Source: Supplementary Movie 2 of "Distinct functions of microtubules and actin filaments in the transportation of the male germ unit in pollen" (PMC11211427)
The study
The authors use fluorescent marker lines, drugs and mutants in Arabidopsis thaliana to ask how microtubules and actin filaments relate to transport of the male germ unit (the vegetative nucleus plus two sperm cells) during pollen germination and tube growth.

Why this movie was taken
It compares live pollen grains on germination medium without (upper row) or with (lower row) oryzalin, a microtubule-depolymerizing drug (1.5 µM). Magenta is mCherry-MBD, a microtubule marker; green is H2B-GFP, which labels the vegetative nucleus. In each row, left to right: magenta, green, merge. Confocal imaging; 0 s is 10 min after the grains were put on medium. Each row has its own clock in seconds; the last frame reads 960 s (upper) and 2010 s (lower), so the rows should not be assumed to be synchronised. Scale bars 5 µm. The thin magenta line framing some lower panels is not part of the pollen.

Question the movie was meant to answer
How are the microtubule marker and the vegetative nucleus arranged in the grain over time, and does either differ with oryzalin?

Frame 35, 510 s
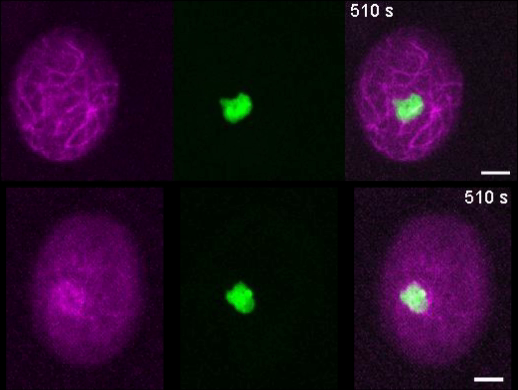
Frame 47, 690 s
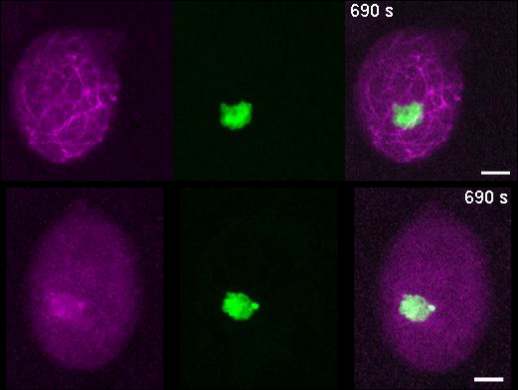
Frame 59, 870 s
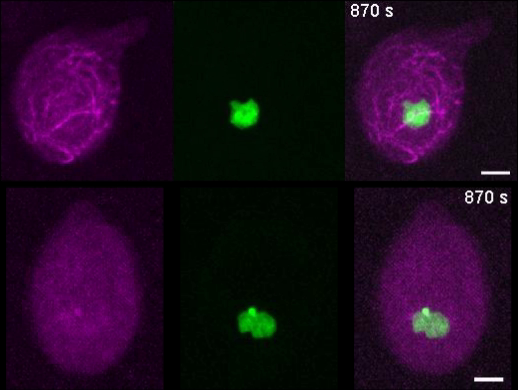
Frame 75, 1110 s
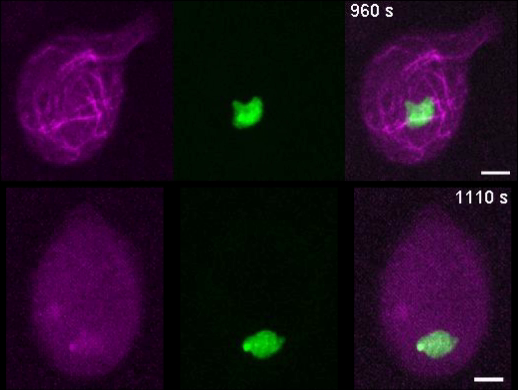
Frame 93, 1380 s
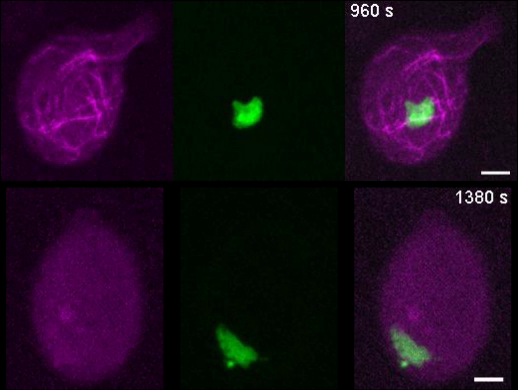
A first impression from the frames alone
A compact, bright H2B-GFP knob moves independently of the nucleus and is alternately joined and apparently separate. Seen: a bright spot lies on the nucleus at 510 s and a knob is distinct from about 630 s. It stands off at 1320 s, is joined by a strand at 1500 s, leads on a neck at 1890-1920 s, and swings several micrometres at 1980-2010 s while the body stays put. It stays compact and brighter than the body. Inference: it could be a chromatin-filled lobe on a thin envelope tether, a micronucleus-like fragment, or labelled chromatin from another source. The background does not explain it. Similar knobs are recorded on untreated nuclei in companion movies, so it is probably not drug-specific.

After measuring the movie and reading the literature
A bright bead that leaves and rejoins pollen nuclei
In several Arabidopsis pollen grains and tubes the large nucleus carries one small bead rich in a tagged histone, which can sit on the nucleus, stand off it on a thread, or travel apart and come back; what the bead is made of is untested.

What is missing comes first: no movie here has an envelope marker, DNA stain or second nuclear reporter, so what the bead is remains inferred.

The vegetative nucleus of pollen is a soft, lobed body. In the oryzalin-treated grain of Supplementary Movie 2 it carries a compact bright H2B-GFP bead from roughly 510-630 s onward, sitting on the margin, joined by a strand at 1500 s and leading on a neck at 1890 s. Between 1980 and 2010 s the bead moves about 6.3 µm while the nuclear centroid moves about 0.6 µm. Its smoothed peak is 1.45-2.25 times the nuclear median once unsaturated. Full separation in this movie is seen at only one sampled time, and its time of origin is hidden by saturation.

The bead is present in six cells: this grain, Movies 3, 4, 5 (weak) and 7, and the untreated tube of Supplementary Fig. 7a. It was not seen in one untreated grain, and the three tubes of Movie 6 cannot be judged. It stands clear of the nucleus in four of the six and returns in all four. Three of those four are joined by a green strand at times. Three of the six cells are untreated, so oryzalin is not required.

The preferred reading, about 50%, is a compact nuclear compartment on a thin projection. Two results count against it. In Movie 3 the bead lies up to about 17 µm from the body with no green link at 12-fold gain, and Supplementary Fig. 7a shows another unlinked bead. A detached micronucleus-like fragment (22%) and an external clump of overexpressed tagged histone (20%) are serious rivals. All six cells use the same marker, and the paper's DAPI panels, though coarse, show no bead. A leak from the microtubule marker is unlikely, because the bead also appears with an actin marker, without a matching magenta spot; Movie 2 itself does show a magenta rise.

The source paper pictures the bead in Figs 3e and 4k and Supplementary Fig. 7a but does not mention it in the passages read. The nearest opened paper describes lobed, deforming vegetative nuclei; a persistent bead that leaves and returns is what remains. Reported decondensed chromatin makes a dense bead either notable or suspect. My search was limited. The cheapest test is an envelope marker plus DNA stain in pollen with a different nuclear reporter.

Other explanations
1. Detached micronucleus-like fragment, about 22%. For: gaps in Movie 3 and Supplementary Fig. 7a. Against: strand at times in 3 cells; repeated return to the same nucleus.
2. Clump of overexpressed H2B-GFP outside the nucleus that sticks to it, about 20%. For: every case uses the same marker; vegetative chromatin is reported to be decondensed without chromocentres; Fig. 1 DAPI panels show no bead, though they are low resolution and in other lines. Against: green strands.
3. Ordinary broad lobe, about 5%. Against: compact, unsaturated peak brighter than the body, stand-off. Ordinary spikes in the same nuclei are dimmer than the body.
4. Sperm nucleus, about 3%. Against: the paper says this marker labels the vegetative nucleus and uses a different sperm marker; one main bead, often leading.
5. Microtubule-marker spot leaking into green: unlikely. In Movie 3 (330-600 s) bead magenta is mostly within 15 units of its surround while green is saturated. Later readings are higher (up to 184 against 80) where the bead meets labelled microtubules, and Movie 2 shows a magenta rise, so this is not a clean exclusion. Supplementary Fig. 7a shows the bead with an actin marker instead of the microtubule marker and no matching magenta spot, which is the stronger evidence.

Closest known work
Nearest opened: PMC8222917 (review, passages): pollen vegetative nuclei are irregular, lobed and change shape while migrating. Left as new: a persistent, compact histone-rich bead that stands off and returns; not in the passages read.
PMC11211427 (source, opened): pictures the bead, does not describe it.
PMC9770095 (passages opened): vegetative nucleus chromatin is decondensed without chromocentres; a dense bead would be an exception or a marker clump.
PMC8062503 (passages opened): H2B-tdTomato pollen tubes and an envelope marker showing a nucleus-sperm tether; no bead in the passages read; its images and movies were not examined.
PMC7921805, PMC4765795, PMC7529407, PMC11828830, PMC11286290: search results only, not opened.

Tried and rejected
Noise or compression: rejected (many time points, several cells, published figures). Drug as a requirement: rejected (untreated Movies 3 and 7, Supplementary Fig. 7a). Brightness before about 750 s in Movie 2 and bead-to-body ratio in Movie 3: unusable, saturated. The first automatic Movie 4 run failed; repeated in a check, where the bead is a separate full-size blob at only four time points by threshold (separation 1-7 µm edge to edge), although faint strands are seen by eye at two of them. Motion statistics and any relation to streaming or tube growth were not measured. Literature search limited to open PubMed Central, six queries.

